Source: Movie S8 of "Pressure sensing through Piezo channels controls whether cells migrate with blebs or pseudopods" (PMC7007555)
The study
The authors use a "cell squasher", a plunger pressing on an agarose overlay, to apply uniaxial load to Dictyostelium amoebae moving under the agarose on glass towards cyclic AMP, and examine how the cells move.

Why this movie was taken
It is part of a test of whether external calcium matters for how cells behave under load. Wild-type (Ax2) cells are under agarose made with nominally calcium-free buffer plus 200 µM EGTA; the load in this experiment is 400 Pa. Green is most likely a GFP reporter for F-actin, though the text does not name it for this movie. Blebs are rounded, expand abruptly, at first lack F-actin at their membrane and leave an F-actin scar; pseudopods are more irregular, expand steadily and keep F-actin at their leading edge. Single panel; the label "Load applied" is present in the last frame. The clock runs from 0 to 8 min 18 s, about 2 s per frame. Scale bar 9 µm.

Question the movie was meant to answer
In calcium-free medium, what kinds of projections does the cell make before and after load is applied, and does its movement change?

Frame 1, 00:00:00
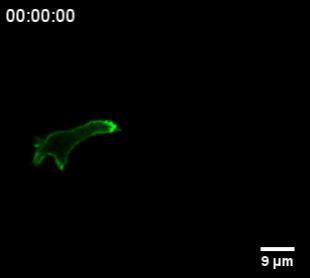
A single Dictyostelium amoeba is crawling, or is poised to crawl, between glass and agarose, where cyclic AMP acts as its attractant. Such cells have two ways of pushing forward. In a pseudopod, Arp2/3-driven actin polymerisation pushes the membrane steadily. In a bleb, myosin II squeezes the cortex until membrane tears free and fluid pressure inflates it, leaving the old cortex behind as an F-actin scar. Load is known to be able to shift confined cells toward blebbing. Here EGTA removes most external calcium, so the experiment asks whether that switch needs calcium entry, perhaps through a stretch-operated channel.

The cell is already polarised, about 25 µm long, with no load label yet. One end is ragged, with several small reporter-bearing projections and a pointed side projection, as expected of a front extending pseudopods. The other end is slender, with a smooth outline, a dense cap of the reporter, probably for F-actin, and a fine trailing spike, which fits a contractile uropod with a retraction fibre. F-actin can also be dense at a growing tip, so one still cannot prove which end leads. A thin, continuous cortex lines the flanks, and I see no actin-poor dome or scar, so nothing suggests a bleb, though one frame cannot show expansion speed.

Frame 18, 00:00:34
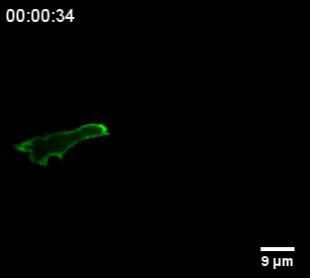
The cell is crawling toward its ragged end and trailing its F-actin-rich slender end as a uropod. Over 34 s the ragged end advances about 5 µm while the slender end withdraws about 3 µm, so the cell stretches slightly as protrusion outpaces retraction. The dense actin at the rear is then probably contractile cortex, where myosin II is known to accumulate, and the spike there is more likely a retraction fibre than a filopodium.

The front advances mainly by one narrow, irregular projection that grows in small steps and keeps reporter along its edge, as expected of a pseudopod driven by actin polymerisation. A neighbouring lobe persists beside it. The pointed side projection shrinks into the flank while its base stays nearly in place, so it was probably an older pseudopod being withdrawn. No rounded, actin-poor dome or scar appears: without a load label, calcium-depleted cells can still move using pseudopods.

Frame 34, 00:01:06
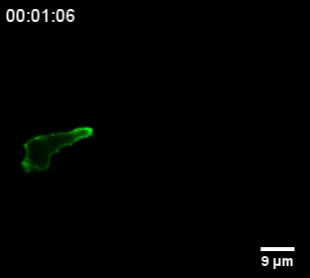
The cell is steering: it gives up the pseudopod that led its advance and builds a new one on the neighbouring side of the front. The old projection shortens by roughly 2 to 3 µm until only a pointed corner remains. Meanwhile the adjacent lobe, at first F-actin-rich at its tip, widens into the cell body and its edge thins to ordinary cortex. From about 0:50 a dense actin patch builds between the two and pushes out as a small, irregular projection, which probably marks where Arp2/3 activity now concentrates. Competing pseudopods are typical of chemotaxing Dictyostelium, though I cannot see the cyclic AMP gradient that would choose between them.

The uropod keeps pulling in, by about 4 µm, and narrows, so the cell shortens to about 21 µm: retraction now outpaces protrusion. Rear contraction, probably by myosin II, therefore continues without much external calcium. The rounded lobe is not a convincing bleb, because it reshapes gradually, keeps its cortex and leaves no scar.

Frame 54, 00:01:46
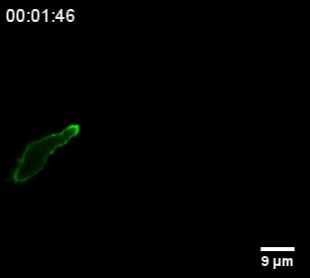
The new pseudopod wins and sets the direction of travel, and the cell aligns behind it. The dense actin patch pushes out about 4 µm in the first 20 s as an irregular, actin-filled projection. It then nearly stalls while its base widens, its dense actin thins and cell body fills it. This probably reflects Arp2/3 activity falling as the network is disassembled and cytoplasm is driven forward. The rounded lobe and the corner left by the old pseudopod are absorbed into the flanks, leaving one tapered front.

Around 1:26 to 1:32, F-actin bands lie just inside the front edge. They could suggest a bleb scar, but the outer edge keeps its reporter and advances gradually, so I favour folded or layered pseudopod actin being cleared.

The uropod retracts steadily by about 3.5 µm, even while the front stalls, consistent with sustained rear contraction. With no load label, I still see no clear bleb.

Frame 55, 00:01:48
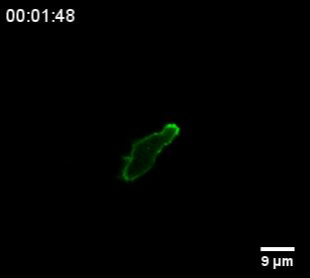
The cell is unchanged in place and polarity; its field of view has been moved. It appears about 29 µm away, far beyond the few micrometres it has been crawling per 40 s, so the field was recentred and displacement cannot be read across this jump.

The cell looks shorter and its F-actin-rich uropod blunter, but this is not a contraction. The uropod end is displaced toward the body only along the direction of the shift, by an amount that fades smoothly to nothing by the middle of the cell, while the front half is undistorted. That is what a scanned image looks like when the stage is still settling, so I read no myosin-driven compaction from it.

What is probably real is a thin spike of about 2 µm on the flank near the front, where only a nub was visible: it lies where the distortion is small. It could be a filopodium, or a retraction fibre left as the edge drew in. The front keeps a thin, continuous cortex, with no actin-poor dome or scar, and there is still no load label.

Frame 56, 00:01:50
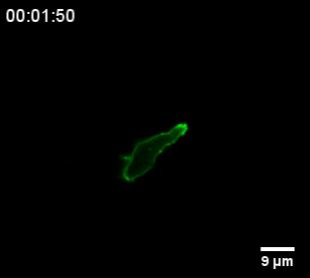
The cell has the same shape it had before the field moved, which confirms that the compaction at 1:48 was an imaging distortion. Its length is back to about 22 to 23 µm, and front, flanks and F-actin-rich uropod all match their outlines at 1:46. The rear has therefore not stretched out within 2 s, and there was no recoil, rear bleb or reversal of polarity.

The biological change is small: the flank spike that appeared near the front persists and is slightly longer, with reporter along it. It is the only new projection, while the broad front beyond it keeps a continuous cortex and does not advance. There is no load label.

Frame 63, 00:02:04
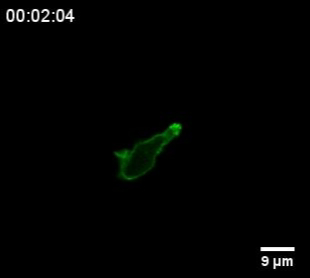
The cell is starting a new pseudopod on the flank just behind its stalled front, at the base of the thin spike. The spike first lengthens from about 3 to 4 µm and thickens by 1:56. From about 2:00 its base fills with reporter, and by 2:04 it has widened into a small, irregular triangle. This growth makes a filopodium-like protrusion likelier than a retraction fibre, and branched actin assembly, probably driven by Arp2/3, is now building around it. A faint reporter-bearing margin also spreads about 1 µm outside the flank cortex between spike and front, perhaps a thin sheet of the same protrusion.

The old front does not advance. The uropod draws in by about 1.5 µm and keeps its dense, clumped F-actin, so the slow rear retraction seen since the start continues.

The new projection grows gradually and is actin-filled throughout, which argues against a bleb; there is still no load label.

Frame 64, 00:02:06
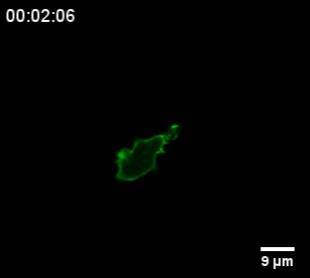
The cell is now seen at a different height, probably nearer the glass, so most of its apparent change within 2 s is not remodelling. The body outline broadens by about 1 to 1.5 µm near the neck and front and ends bluntly, short spikes resembling retraction fibres appear at the rear flank, and the uropod's dense F-actin is cut down to a short bar and a thin, hollow outline while its tip stays almost in place. Changes in front, flank and rear together, faster than any protrusion so far, fit a step in the optical section better than disassembly of the uropod's actin network. A mechanical disturbance that flattens the cell is possible, but there is no load label.

The new flank pseudopod persists at this level as a compact, F-actin-dense knob without its pointed spike. It is rounded but full of reporter, and the cortex looks continuous around most of the body, so I see no clear bleb.

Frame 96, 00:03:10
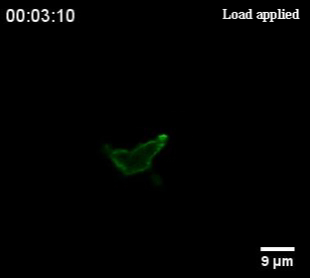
The cell turns again: the knob on its flank becomes the leading pseudopod. It pushes out about 4 µm by 2:48, irregular and packed with reporter, as expected of Arp2/3-driven growth. Its base then widens and fills with cell body. The old front withdraws about 2 µm into a flank corner, and the uropod retracts about 4 µm, keeping its F-actin-rich tip. With the two ends pulling apart at an angle, the body as a whole has nearly stopped, at about 1.5 µm/min from 2:34, compared with about 4.6 µm/min at the start. This slowing begins before load.

The load label appears at 3:00. The pseudopod tip then fades and loses much of its dense reporter by 3:10, while the visible body outline shrinks by about 15%. Load may be suppressing actin assembly, but the cell probably also left the focal plane as the agarose was pressed, as the uropod seemed to at 2:38. A faint projection on the opposite flank predates the load.

Cortex now crosses the pseudopod's base, but the dim material beyond it was already an actin-filled projection, so this is not a convincing scar. I see no bleb soon after loading.

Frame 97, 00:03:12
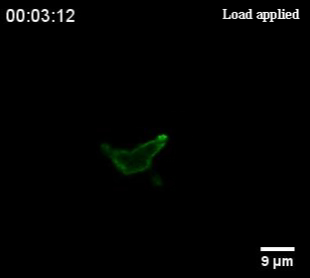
The cell barely moves in these 2 s, but its pseudopod regains definition, which weakens my suggestion that load had shut down actin assembly there. The blurred tip returns as a compact, reporter-filled knob, at most about 0.5 µm further out, while the cortex at its base becomes more diffuse. The faint projection on the opposite flank also sharpens slightly. Because the projections become clearer as nearby cortex blurs, a small change in focal height or cell tilt is the simplest explanation, although some fresh F-actin assembly at the tip is possible.

The uropod holds its position and its dense F-actin, so I see no retraction or loss of polarity.

The knob is roundish, but it was already there and contains reporter throughout, and the clear cortical line across its base fades with the blur. That makes a bleb and scar still less convincing. Under load, without much external calcium, I still see no abrupt bleb expansion.

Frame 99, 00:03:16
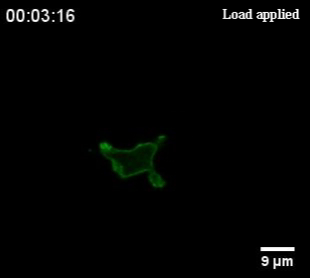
The pseudopod and the opposite-flank projection are both actin-rich protrusions that the cell is keeping under load, further evidence that load has not abolished F-actin there. The pseudopod knob sharpens and brightens over 4 s with little advance. The opposite projection resolves from a blur into a rounded lobe about 4 µm long on a narrow neck. Because it fills the place of the earlier blur and has reporter around its rim, densest at its tip, it has mostly come into focus; I would not call it a newly inflated bleb.

The uropod tip stays put, but its neck thins and its dense F-actin shrinks to a short bar, while cortex closes across its base and the body broadens by about 1 µm. This resembles 2:06, and probably reflects a changed focal height, cell flattening by the plunger, or both, though some real rear remodelling is possible. The flank beside the pseudopod gains a ruffled actin patch, perhaps new assembly. There is no clear scar or net migration.

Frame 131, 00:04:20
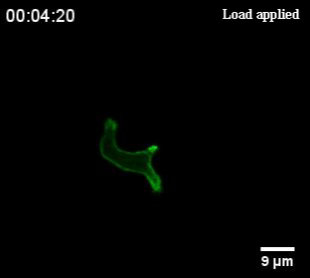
The cell stays almost in place at first, then resumes crawling under load with a new pseudopod. For about 30 s the knob creeps forward only about 2 µm while its base widens and cell body fills it. Meanwhile the opposite lobe, a competing pseudopod with F-actin densest at its tip, lengthens by about 3.5 µm. Pulled two ways, the body moves only about 1.2 µm/min until 3:50. From 3:48 a narrow, reporter-filled extension grows from the knob's corner, gaining about 4 µm by 4:10, and the opposite lobe pauses, then withdraws about 2 µm and narrows; the body now moves at about 4 µm/min. This repeats the grow, stall and fill cycle seen before load, so the load has not stopped actin-driven protrusion despite scarce external calcium.

The uropod draws in by about 4 µm, so rear contraction, probably by myosin II, continues. By 4:10 its dense F-actin visibly rejoins the body, so the apparent loss at 3:16 was probably mostly focal. The ruffled flank patch fades into smooth cortex.

The arc across the new extension's base at 3:58 is no convincing scar, since growth was gradual and actin-filled. I see no clear bleb, though a very brief one could be missed.

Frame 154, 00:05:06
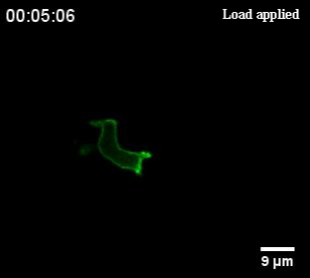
The cell is pulling in its rear under load while its front gains little, so it shortens and its body is carried forward mainly by retraction. The longer of its two rear projections retracts by about 7 µm, fastest at first, and the body moves at about 5.5 µm/min. The rear's F-actin condenses into a dense plug by 4:36, then thins into a bar across a blunt rear with a pointed remnant, probably a retraction fibre. This fits an actomyosin contraction, probably driven by myosin II and needing little external calcium. The smaller actin-dense rear corner is drawn forward about 2.5 µm.

At the front, the tip advances only about 1.5 µm by 4:44 as dense reporter clears and cell body fills the old pseudopod. It becomes a rounded cap by 4:58, but it barely advances and keeps its rim, so I do not read it as a bleb. From its corner a narrow, reporter-containing projection then appears, reaching about 3 µm sideways by 5:06: another turn by pseudopod. A blurred patch beside the flank may be a second, out-of-focus projection; its link to the cell is unclear.

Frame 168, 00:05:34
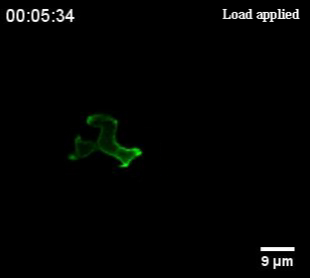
The cell is extending two competing pseudopods under load while its rear contracts, so cytoplasm is probably being driven forward into both. The blurred patch beside the flank now proves to be part of the cell: it sharpens into a fan-shaped lobe on a narrow neck, partly by coming into focus. Its outer edge also spreads about 3 µm, with F-actin at one corner by 5:16 and at a second after 5:24, as if Arp2/3 activity had split between two sites. The sideways projection at the front gains only about 1 µm, but from 5:24 it widens to about 3 µm, fills with cell body and keeps F-actin at its tip.

The two actin-dense rear corners draw in by about 2.5 and 4 µm, and the body just ahead of them narrows, consistent with myosin II contraction. The lobe was rounded and faint-rimmed around 5:20, but it grew gradually and left no clear scar, so I still see no convincing bleb.

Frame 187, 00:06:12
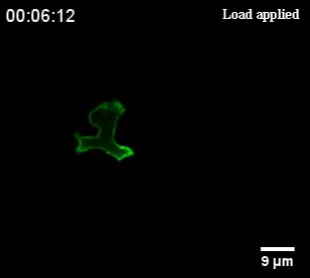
The cell switches its leading edge again under load: it stops feeding the sideways projection and builds a new pseudopod at the opposite front corner. After a focal shift at 5:38 to 5:42, which accounts for the abrupt changes then, the old tip has lost its dense F-actin and is a smooth lobe with a thin cortex that hardly advances. The new projection is ragged and reporter-filled, gaining about 3 µm by 6:12, probably through Arp2/3-driven assembly. The fan-shaped lobe, now openly continuous with the body, withdraws its far corner by about 2 to 3 µm, and its edge turns concave between actin-bearing corners, so it is losing the competition. Both rear corners draw in by about 2 µm, consistent with continued myosin II contraction.

From 6:04 a thin arc rises about 1 to 1.5 µm beyond the front edge beside the new projection, while an F-actin line stays where the edge was and fades by 6:12. This is the best bleb-and-scar candidate so far. Reporter on the arc does not exclude a bleb at 2 s per frame, because such cells rebuild a bleb's cortex in under a second and lose the scar within seconds (PMC5051935). But the arc takes about 4 s to rise, at roughly 0.3 µm/s, so layered pseudopod actin fits too. I count it as a possible small bleb; protrusion still looks mainly pseudopodial.

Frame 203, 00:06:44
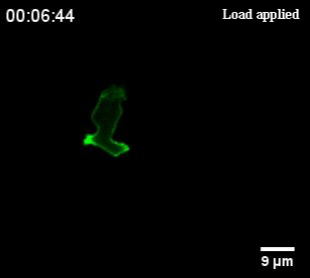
The cell commits to the new pseudopod and withdraws its rival, resolving the competition into one main front under load. The pseudopod splits into two actin-dense prongs and gains about 2 µm by 6:22, nearly pauses until 6:34, then advances almost another 2 µm. By 6:44 a ragged, reporter-bearing cap spans the prongs while cell body fills in behind. This probably reflects two neighbouring Arp2/3 sites merging into one broad edge, though the cap is faint and perhaps partly out of focus. The smooth lobe left by the old sideways projection flattens into the flank.

The fan-shaped lobe loses its concave edge and shortens by about 2 to 3 µm, while its F-actin condenses from 6:28 into a very dense plug. As at 4:36, this suggests actomyosin contraction, so a former pseudopod now behaves like a uropod. The original rear draws in about 1.5 µm.

The notched, actin-filled front argues against a bleb.

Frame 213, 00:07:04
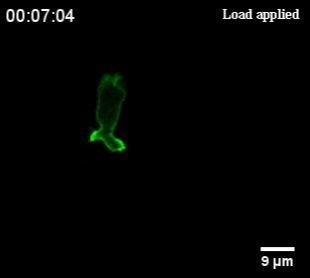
The cell now crawls as a single elongated body under load, advancing with its pseudopod front while both rear arms pull in. The front gains about 2.5 µm in the first 10 s, then slows to less than 1 µm in the next 10 s. Its faint cap proves to be real protrusion: it resolves into ragged, reporter-bearing prongs separated by a notch, so the two probable Arp2/3 sites have not merged into one smooth edge, as I suggested. Cell body fills in behind, and one shoulder rounds out gradually beneath a thin cortex.

The former pseudopod draws in by about 1.5 µm while its dense F-actin plug shrinks to a short bar, repeating the condense-then-thin sequence at the rear after 4:36. The original rear retracts by 1 to 1.5 µm with reporter strong around its rim, and the neck narrows, consistent with myosin II contraction pushing cytoplasm forward.

A faint line crosses the base of the prongs around 6:58, but the actin-filled material beyond it makes a bleb scar unlikely.

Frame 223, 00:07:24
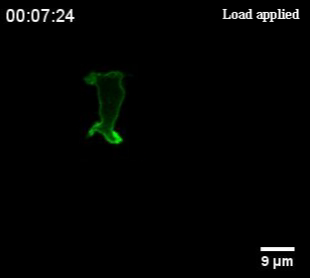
The cell stops extending straight ahead and spreads its front sideways under load, starting another turn with a pseudopod. The leading edge gains less than 1 µm forward and flattens as its notch fills in. Meanwhile the prong on the former pseudopod's side pushes out about 4 µm laterally from about 7:08, steadily and filled with reporter, probably because Arp2/3 activity has shifted to that corner. By 7:24 a faint, thin spike stands at the opposite corner, perhaps a filopodium.

The original rear draws in by about 2 µm, and its F-actin condenses along one side from about 7:14, consistent with continued myosin II contraction. The former pseudopod moves only about 1 µm, losing its dense bar and thinning into a slender arm. With the rear outpacing the front, the cell shortens slightly.

A small double contour of F-actin lies along the flattened edge by 7:24. It could be a tiny bleb and scar, but its outer line already carries reporter and I see no abrupt expansion, so folded pseudopod cortex is likelier.

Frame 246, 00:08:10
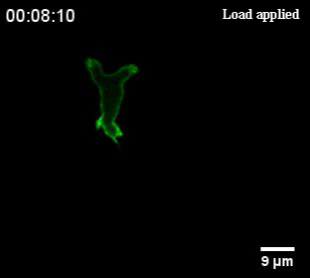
The cell splits its front into two competing pseudopods under load instead of completing the sideways turn I suggested. From 7:32 the lateral prong sprouts a new, actin-filled tip facing forward, while its sideways part shrinks to a nub and merges into the flank. The opposite corner, where the thin spike stood, fills with reporter by 7:40 and grows outward about 4 µm by 8:02. Both arms keep F-actin densest at their tips, probably marking separate Arp2/3 sites, while the edge between them becomes one concave cortex and draws back about 1 µm.

The former pseudopod shortens by about 3 µm and condenses into a dense plug by 8:10. The original rear withdraws about 2 µm, leaving a probable retraction fibre from 7:54, consistent with myosin II contraction.

The second arm looks like a rounded knob around 7:48, with a line across its base, but it contains reporter and then becomes pointed, so I favour a pseudopod over a bleb.

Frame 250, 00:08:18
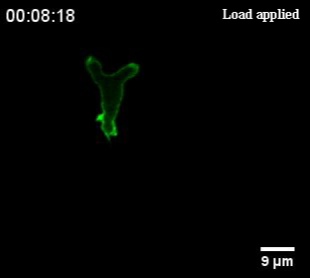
The cell holds its two-armed front under load while the rear keeps pulling in, so it ends the movie still competing between pseudopods. Both arms gain only about 0.5 µm. Their dense tips thin toward F-actin-bearing rims as cell body fills in, most clearly in the second arm, repeating the stall and fill phase. The concave edge between them stays put. The second arm's cap is rounded, but it forms gradually and leaves no scar.

The former pseudopod's dense plug draws in by 1 to 2 µm. The original rear narrows and swings toward the body axis, carrying its spike's outer end about 3 µm sideways, so that presumed retraction fibre is probably not firmly anchored at its tip.

Overall, with little external calcium, this cell used pseudopods and kept moving before and after load, with no convincing bleb. That fits a calcium requirement for load-induced blebbing, but one cell without a calcium-containing control cannot establish it.

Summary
A Dictyostelium cell moves by pushing its front outward, through actin polymerisation (pseudopods) or pressure-driven blebs, while myosin II is known to contract its rear. Here calcium entry is limited by EGTA. Before load, the cell crawled with irregular, reporter-filled pseudopods and an F-actin-rich uropod, switching its leading pseudopod around 1:06 and again from 2:04 to 2:48. The abrupt shape change at 1:48–1:50 was a distortion from moving the field, and that at 2:06 was mostly a change of focal plane.

Load was on from 3:00, with a focal change until 3:16. The pseudopod crept forward opposite a competing lobe, and a new one grew from 3:48 to 4:10. From 4:20 to 5:06 the rear contracted, moving the body while the front gained little. Two pseudopods competed around 5:34, and a new front took over by 6:12. The losing fan-shaped lobe condensed into a dense F-actin plug by 6:44. The cell then elongated, and its front forked from about 7:30. It still held both arms at 8:18, with its rear drawing in.

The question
The cell made pseudopods before and after load: irregular, gradually extended and rich in F-actin (0:34–1:46, 2:04–2:48, 3:48–4:10, 5:42–6:44, 7:08–8:18). I saw no unambiguous bleb. One small double contour at 6:04–6:12, with an inner F-actin line that faded in about 8 s, could be a bleb. At 2 s per frame, reporter on its outer edge cannot exclude this, since a bleb's cortex can re-form in under a second (PMC5051935). Blebs were at most rare.

The cell kept moving under load. Its body shifted about 19 µm between 3:16 and 8:18, about 4 µm/min net, compared with 4.6 µm/min over the first 1:46. It nearly stopped between about 2:34 and 3:50 (1–2 µm/min where measurable), but this began before load, and speed then recovered to 4–7 µm/min. So I see no lasting arrest. Its direction also turned, beginning before load.

The movie answers the projection question well for this cell, and the movement question partly, because the pre-load record is short. Without a calcium-containing control, it cannot show that calcium is required for blebbing.

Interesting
1. Pseudopods repeatedly grow, stall and fill with cell body as dense F-actin clears (1:06–1:46, 4:10–4:44, 8:10–8:18). Arp2/3 activity may fall before cytoplasm enters. The sequence is fairly certain; the cause is a guess. Image Arp2/3 or SCAR with F-actin, and partly inhibit Arp2/3.

2. A losing pseudopod becomes uropod-like, twice: the opposite-flank lobe of 3:16 condenses into an F-actin plug by 4:36, and the fan-shaped lobe of 5:34 by 6:44; both are pulled in. Myosin II may be recruited to failed fronts. I am fairly sure of the conversion, but myosin is unseen. Image labelled myosin II and test myosin II-null cells.

3. The cell slows when opposed projections coexist, before load as well as after (2:34–3:50), and speeds up once one becomes the rear. Compression could weaken competition between fronts, but low calcium, altered adhesion or a disturbed cyclic AMP gradient could too. Confidence is low, since competing pseudopods also occurred before load, and two coexisted around 5:34 while the body moved fast. Count fronts and speed in many cells, crossing load with calcium while imaging a gradient tracer.

